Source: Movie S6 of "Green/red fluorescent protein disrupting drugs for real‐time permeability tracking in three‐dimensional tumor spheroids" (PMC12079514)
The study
The authors grow spheroids from cancer cell lines expressing fluorescent proteins, add small-molecule enzyme inhibitors, and image the live spheroids by automated microscopy to ask whether fluorescence can be used to follow drug penetration in real time.

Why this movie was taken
It belongs to a comparison of three covalent EGFR inhibitors in Cal33 spheroids (human head and neck squamous cell carcinoma cells expressing eGFP). By its caption this one is osimertinib; sister movies show neratinib and afatinib in the same format, and nothing printed in the frames names the drug. According to the text, spheroids in this experiment were 96 h old, in ultra-low-attachment round-bottom wells, with drug at 0.03 mg/mL. Single panel: brightfield (grey) overlaid with the GFP channel (green = eGFP made by the cells). LionHeart FX widefield microscope, 4X brightfield objective. The printed clock runs from 0:00:00 to 5:00:00 (h:min:s) over 21 frames, about 15 min apart. The scale bar's length is not given.

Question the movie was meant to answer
Does the GFP signal in the spheroid change during 5 h with the drug, and if so, when, where and how far?

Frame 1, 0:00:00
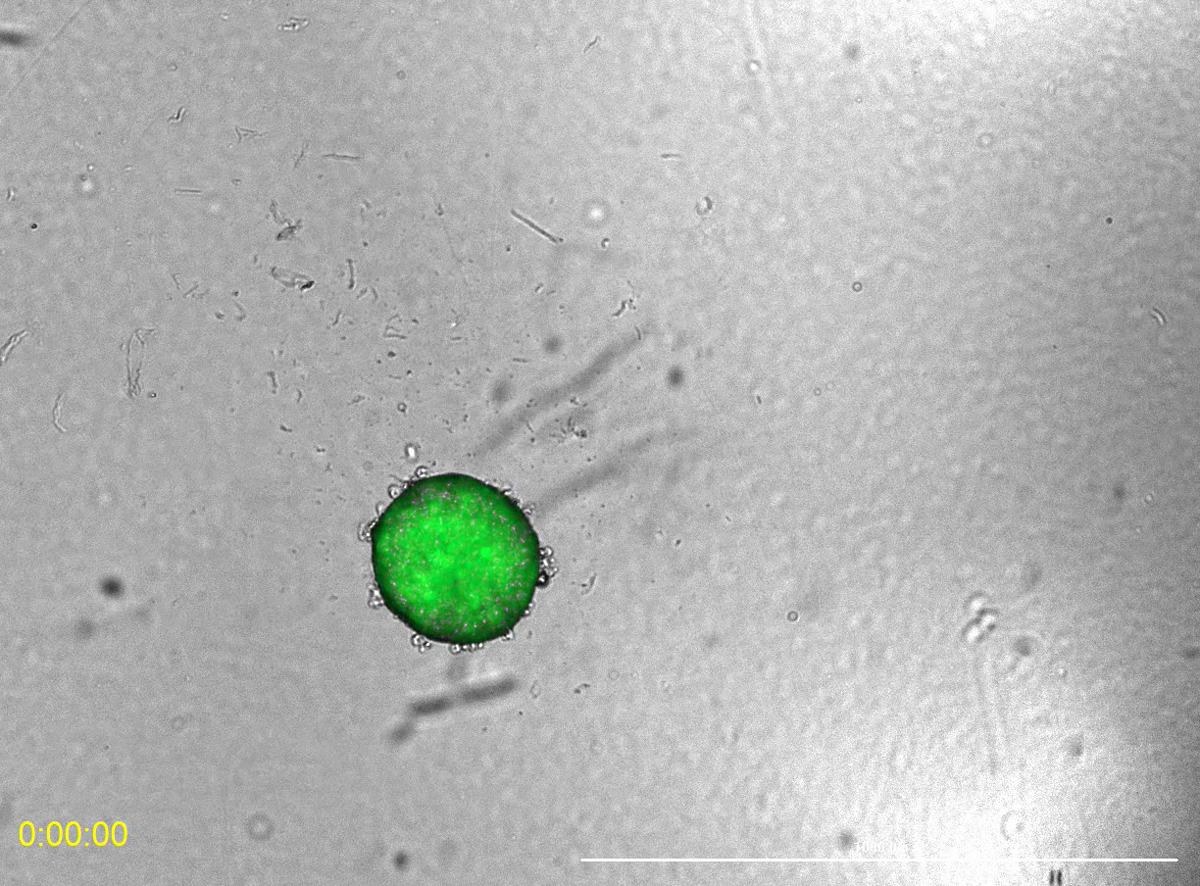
Cal33 carcinoma cells, denied a surface to grip, have adhered to one another and compacted into a spheroid, a small avascular model of a tumour. Such cohesion usually depends on E-cadherin junctions in epithelial cancer cells. Nutrients and drugs must enter from the surface, moving between and through the cells. Osimertinib is known to bond covalently to a cysteine in the EGFR kinase pocket, blocking growth and survival signalling. The eGFP, however, reports neither drug nor receptor directly: its signal depends on how much folded protein the cells retain and on conditions such as pH. eGFP is normally long-lived, so a loss within hours would point to membrane leakage, quenching or acidification more readily than to halted synthesis.

At clock zero the spheroid is intact and compact, with a nearly circular, sharp border, and eGFP shines across its whole projected area, so many cells still hold functional protein. The fainter rim need not mean that drug has acted there, because widefield light sums through less tissue at the edge of a sphere. Small round cells cling to the outside with no obvious eGFP; they are probably shed or dying cells that never integrated. This is the baseline for judging any change.

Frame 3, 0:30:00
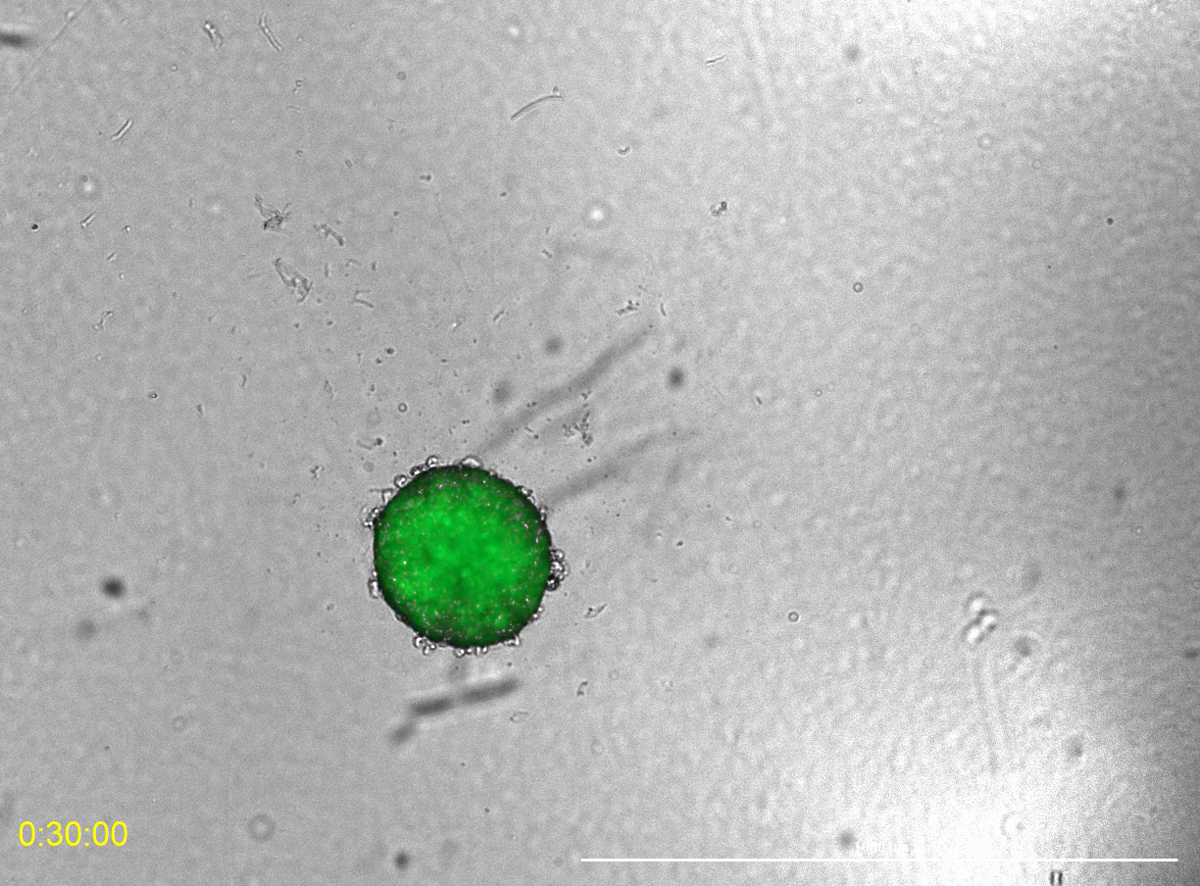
The spheroid swells early, and its eGFP is spread over a larger area before much of it is lost. Its diameter grows by about 7%, nearly all in the first 15 minutes, then holds; if it stayed spherical, that is roughly a fifth more volume. Division cannot add tissue that fast, so the cells have probably taken up water or relaxed their contractile tension and loosened against one another, though flattening in the well could also widen the outline. Spheroids given neratinib or afatinib in the sister movies widen at the same moment, so handling, warming or medium is a likelier trigger than osimertinib itself.

By 15 minutes the spheroid looks clearly dimmer, about 15% over its middle, but its summed signal is nearly unchanged. Spreading the same protein over about 14% more area therefore explains most of this step, and a focus shift may add to it. A real loss starts to show by 30 minutes, when the summed signal is about 6% below baseline. No dark front moves inward from the rim. The border stays sharp and the peripheral cells remain attached, so the tissue has not broken apart.

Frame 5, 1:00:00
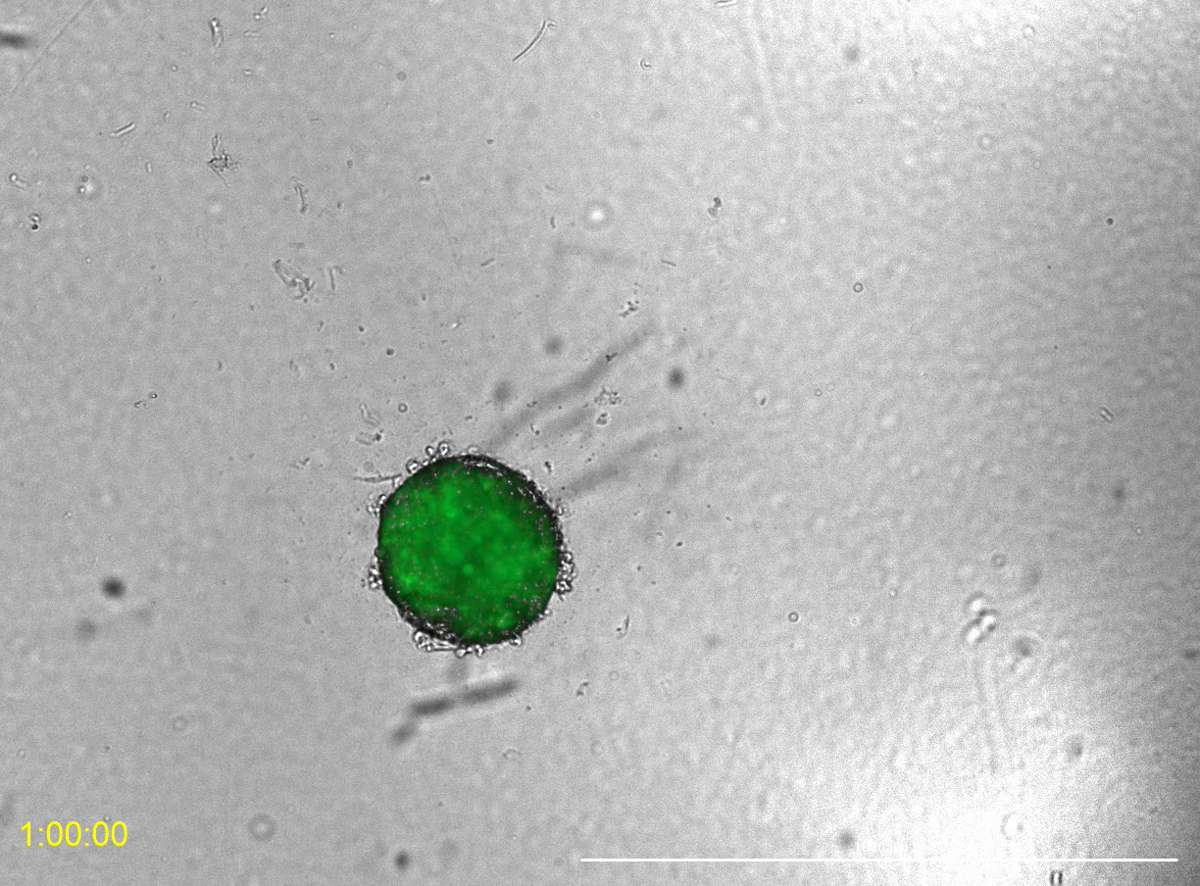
The cells now lose eGFP in earnest, across the whole projection and fastest in patches of the outer layer. By 45 minutes, patches on opposite sides of the rim turn dark and granular, and by one hour they have widened into arcs whose signal has fallen by up to about half since 0:30, against roughly a quarter over the middle. These patches are uneven, so they are not simply the thin edge of a sphere. Surface cells meet the drug first, and some have probably become leaky and released their eGFP, while their rough, scattering texture suggests damage.

The interior grows mottled as it dims, with a few brighter cells or clusters, so cells seem to differ in how much signal they keep. The spheroid widens only another 4%, and its summed signal falls by about 17%, so dilution cannot explain this loss. Photobleaching is also a poor explanation: an afatinib-treated spheroid in a sister movie of the same format holds its central brightness over this period. The dose is roughly 50–60 µM, far above what EGFR inhibition needs, so off-target membrane or lysosomal toxicity is plausible. Other weakly basic, membrane-permeable drugs load lysosomes and acidify the cytosol before the lysosomes leak [PMC9989825], which could dim eGFP in sealed cells; whether osimertinib does so here is a guess.

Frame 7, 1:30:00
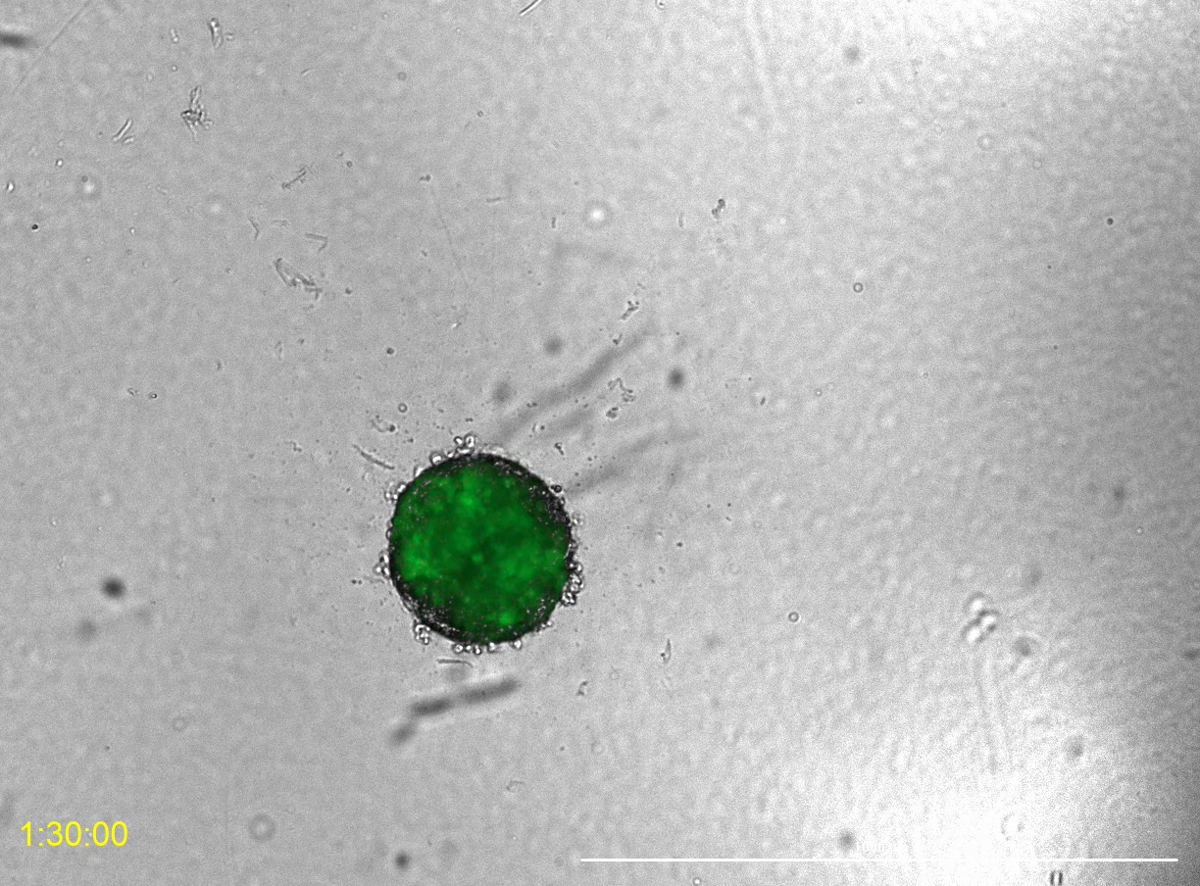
The spheroid keeps losing eGFP quickly, and the loss remains uneven between groups of cells. The summed signal falls by about a fifth between 1:00 and 1:30, most steeply over the thick central part of the projection and between a few bright clusters, so the mottling sharpens. These clusters keep their relative positions as the spheroid shifts and turns slightly, so they are probably real groups of cells retaining more signal, from higher expression, tighter packing or slower injury. Uniform photobleaching alone would not readily increase this contrast.

The arc on one lower flank thickens, while the others change little, which fits local, continuing injury to surface cells. A thin outer layer losing its signal would dim the projected edge most and the middle least. The strong central loss therefore suggests that cells beneath the surface are dimming too, although injured caps above and below, or light blocked by denser tissue, could contribute. No even front is visible.

Diameter is essentially unchanged, so swelling has paused and cannot explain this dimming; leakage or quenching is likelier. The round outline persists, so the cells still cohere even as eGFP falls.

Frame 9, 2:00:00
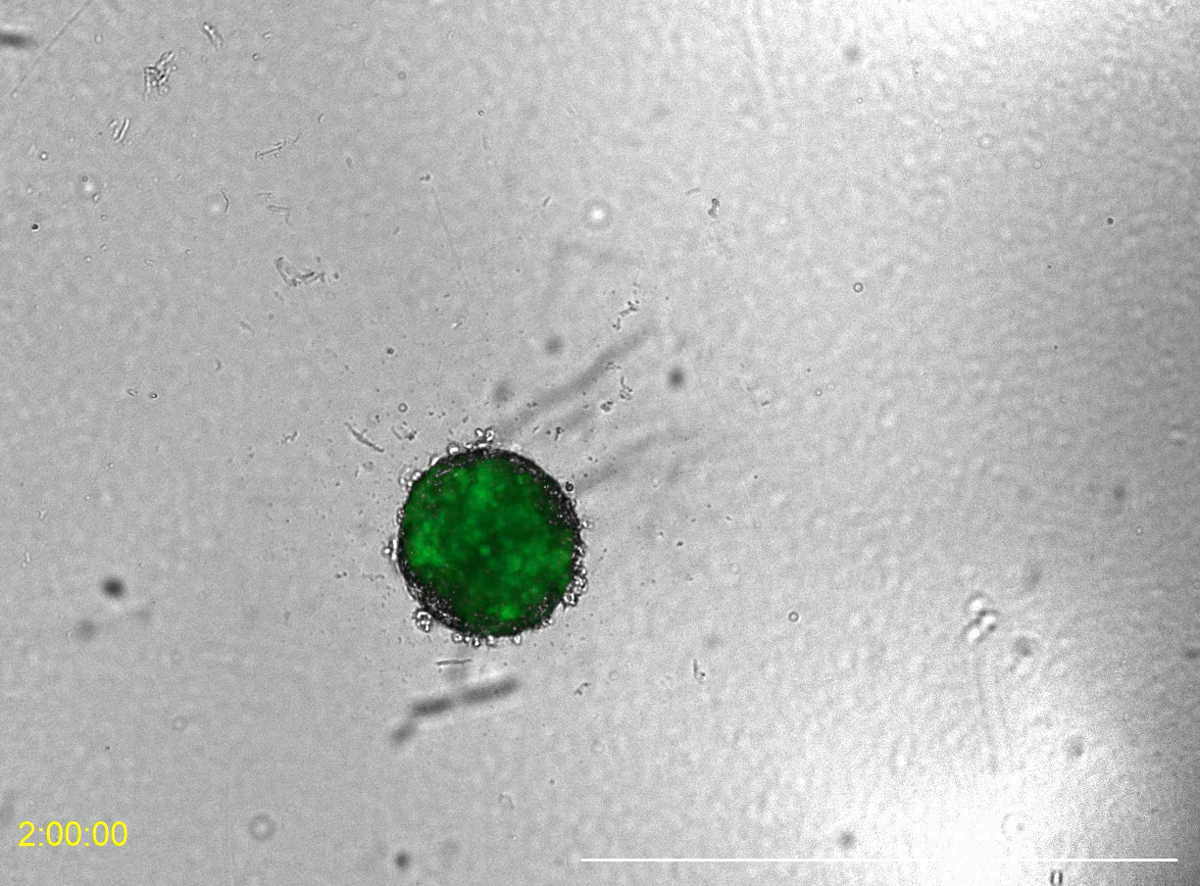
The spheroid's eGFP loss is slowing, and injury at its surface remains confined to separate arcs. By two hours, the dark, granular arcs run over the top and down one flank, with another, thicker arc on the opposite lower side, reaching about a fifth of the radius. Signal still reaches the border on the remaining flanks, so the arcs have not closed into a shell. Surface cells probably differ in membrane damage or local exposure, although their denser, more scattering texture also darkens the rim.

Inside, the signal fades gradually through 1:45 and 2:00; the summed loss is about 10% in this half hour, half that of the one before. The same bright clusters remain while the areas between them deepen, so some cells are still retaining eGFP. The spheroid narrows by about 1%, so swelling has ended and cannot be thinning the signal. Away from the arcs, the middle of the projection has lost as large a fraction as the edge, so a purely surface-first loss does not explain the whole pattern. The spheroid drifts as one body with its attached round cells, so adhesion is outlasting the loss of fluorescence.

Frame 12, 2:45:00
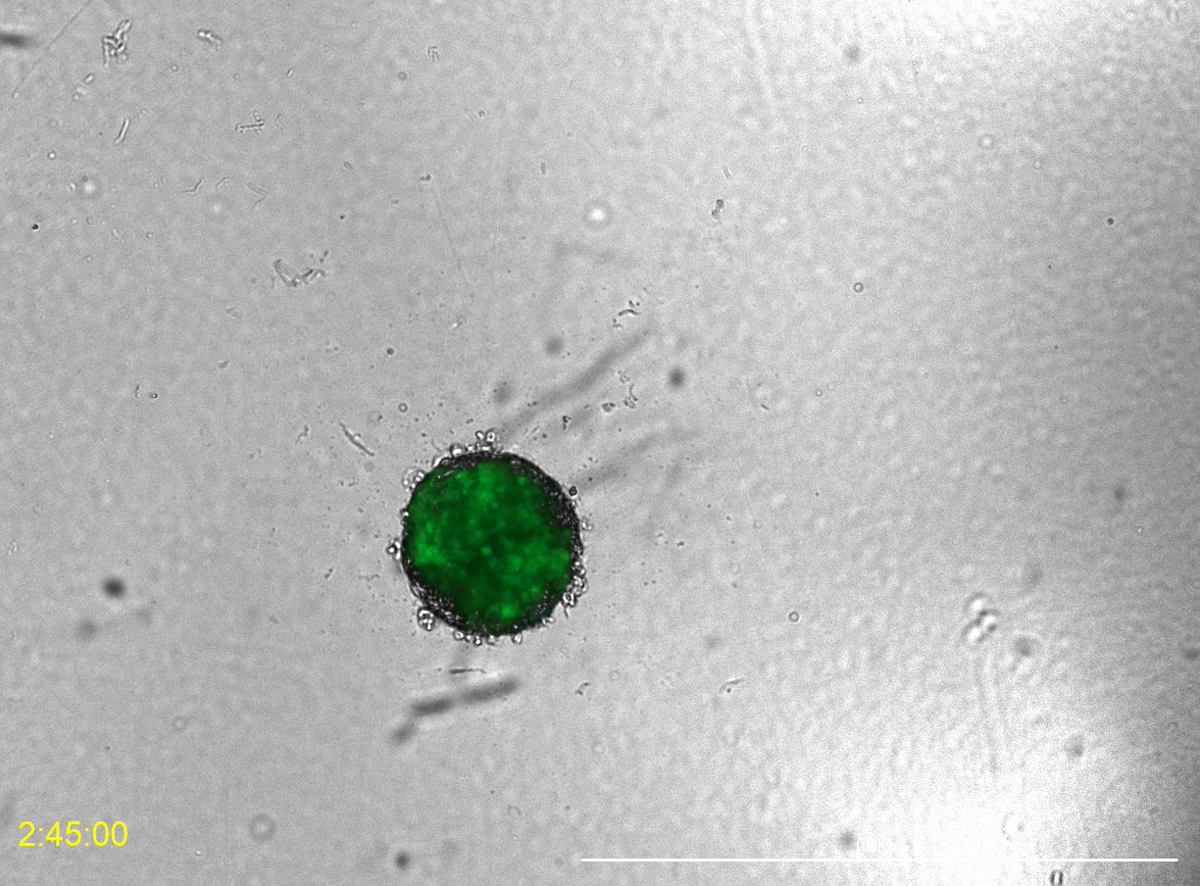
The spheroid begins a slow, steady contraction while its eGFP loss eases further. It narrows by about 2% from 2:00 to 2:45, a little in every frame, so the swelling has reversed. Injured cells may be losing volume, or surviving cells may be pulling the tissue in. The summed signal falls by about 10% over these 45 minutes, less over the middle because compaction concentrates the protein that remains.

The bright interior clusters keep their pattern and nearly their intensity, so many cells still hold functional eGFP. A slowing like this fits the most exposed or sensitive cells failing first, with others shielded by tissue that probably binds the drug as it enters. The dark, granular arcs hardly widen, even on the lower flank where they are thickest, and signal still meets the border elsewhere. The small round cells stay attached, so the surface is damaged in places without visibly shedding.

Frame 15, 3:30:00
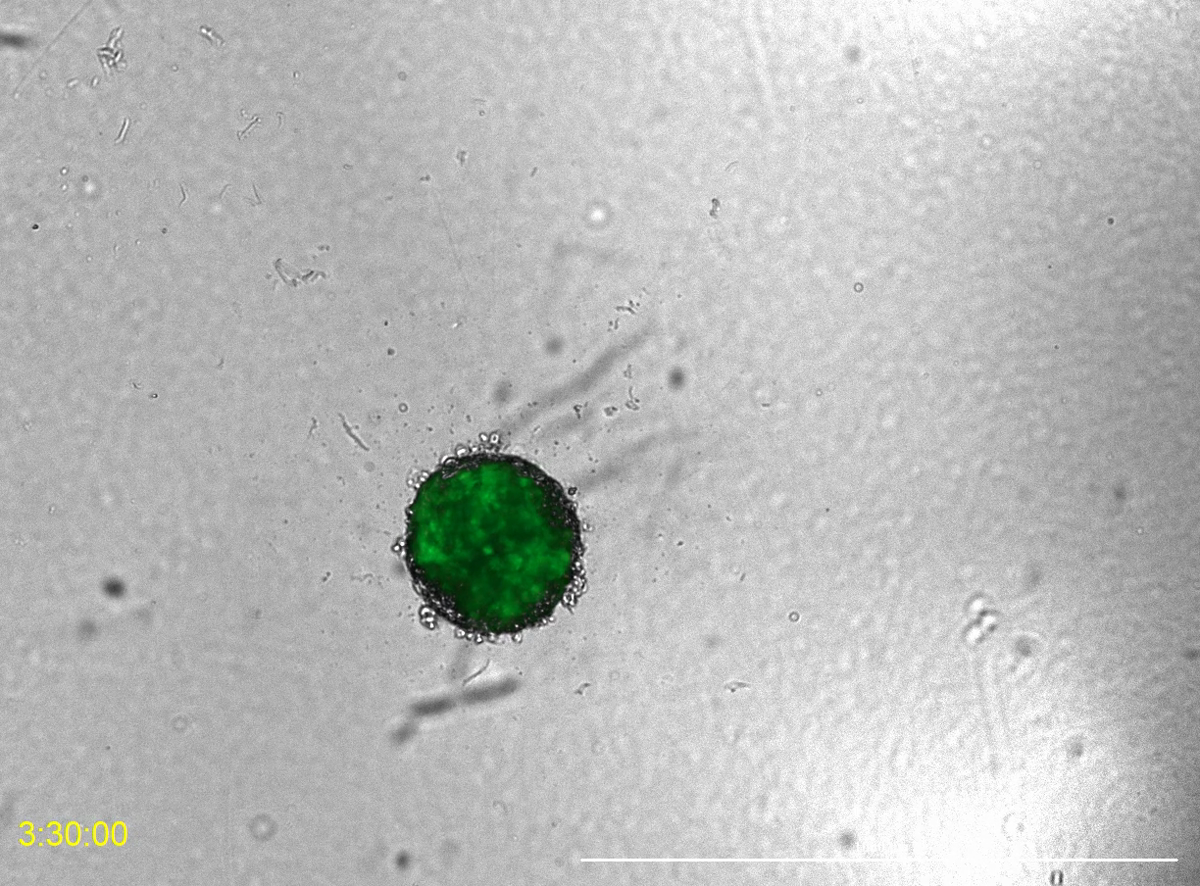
The spheroid is still slowly contracting, and one group of cells that had kept its eGFP now starts to lose it. A bright cluster near the lower edge, steady until 3:00, drops by about a quarter by 3:30 while most other clusters hold. So selective a loss cannot come from bleaching, or from focus or lamp changes across the field; those cells have probably become leaky, or their eGFP has been quenched.

The spheroid narrows by roughly another 2%. One flank moves inward, carrying its attached round cells, and the interior clusters draw slightly closer without rearranging. The tissue therefore still transmits force or settles as a connected body. Injured cells are probably losing water and volume, though active actomyosin contraction by surviving cells would look similar.

Elsewhere the interior brightness is nearly unchanged, but the summed signal still falls by about 5%; tighter packing hides part of that decline. The dark, granular arcs persist without clear inward advance, so the injury is not visibly sweeping into the core. Whether drug has got further in without dimming eGFP cannot be told from this signal.

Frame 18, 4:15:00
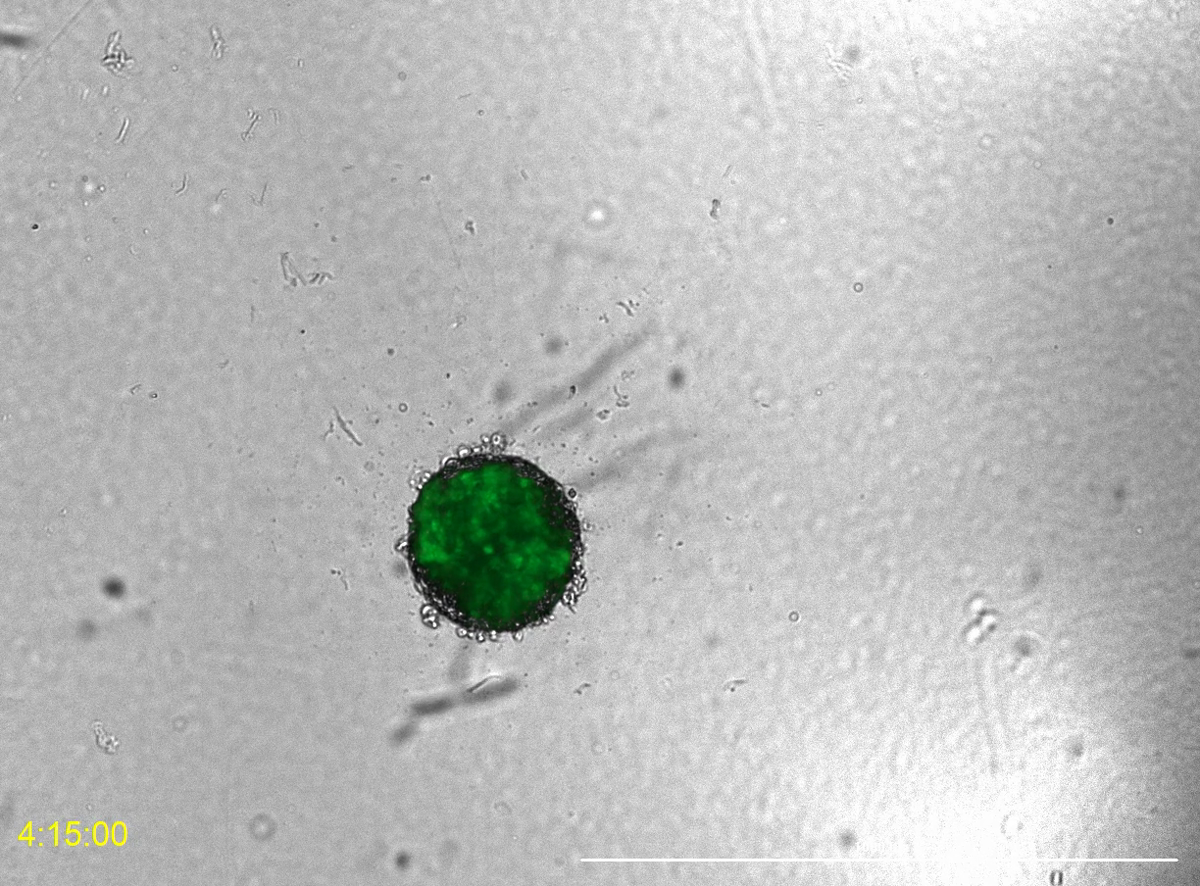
The spheroid loses eGFP slowly overall, but a few groups of cells now go dim within minutes. The cluster near the lower edge that had begun to fade loses most of its remaining contrast by 3:45, and another bright spot inside one flank falls by about a quarter between 3:45 and 4:00, while other clusters stay nearly constant. Such abrupt, unsynchronised losses suggest individual cells or small groups failing one after another, probably as their membranes leak, although local acidification or quenching would look similar.

The summed signal falls by about 7% between 3:30 and 4:15, with no cluster clearly gaining signal. The spheroid narrows by a further 1–2%, so contraction continues gently. The dark, granular arcs at the surface keep about the same width, so there is no sign that they are closing over the remaining flanks.

Cells that keep their signal are not necessarily healthy: a cell with blocked EGFR or failing metabolism can keep its eGFP while its membrane stays sealed. The attached round cells remain in place, so the tissue still coheres.

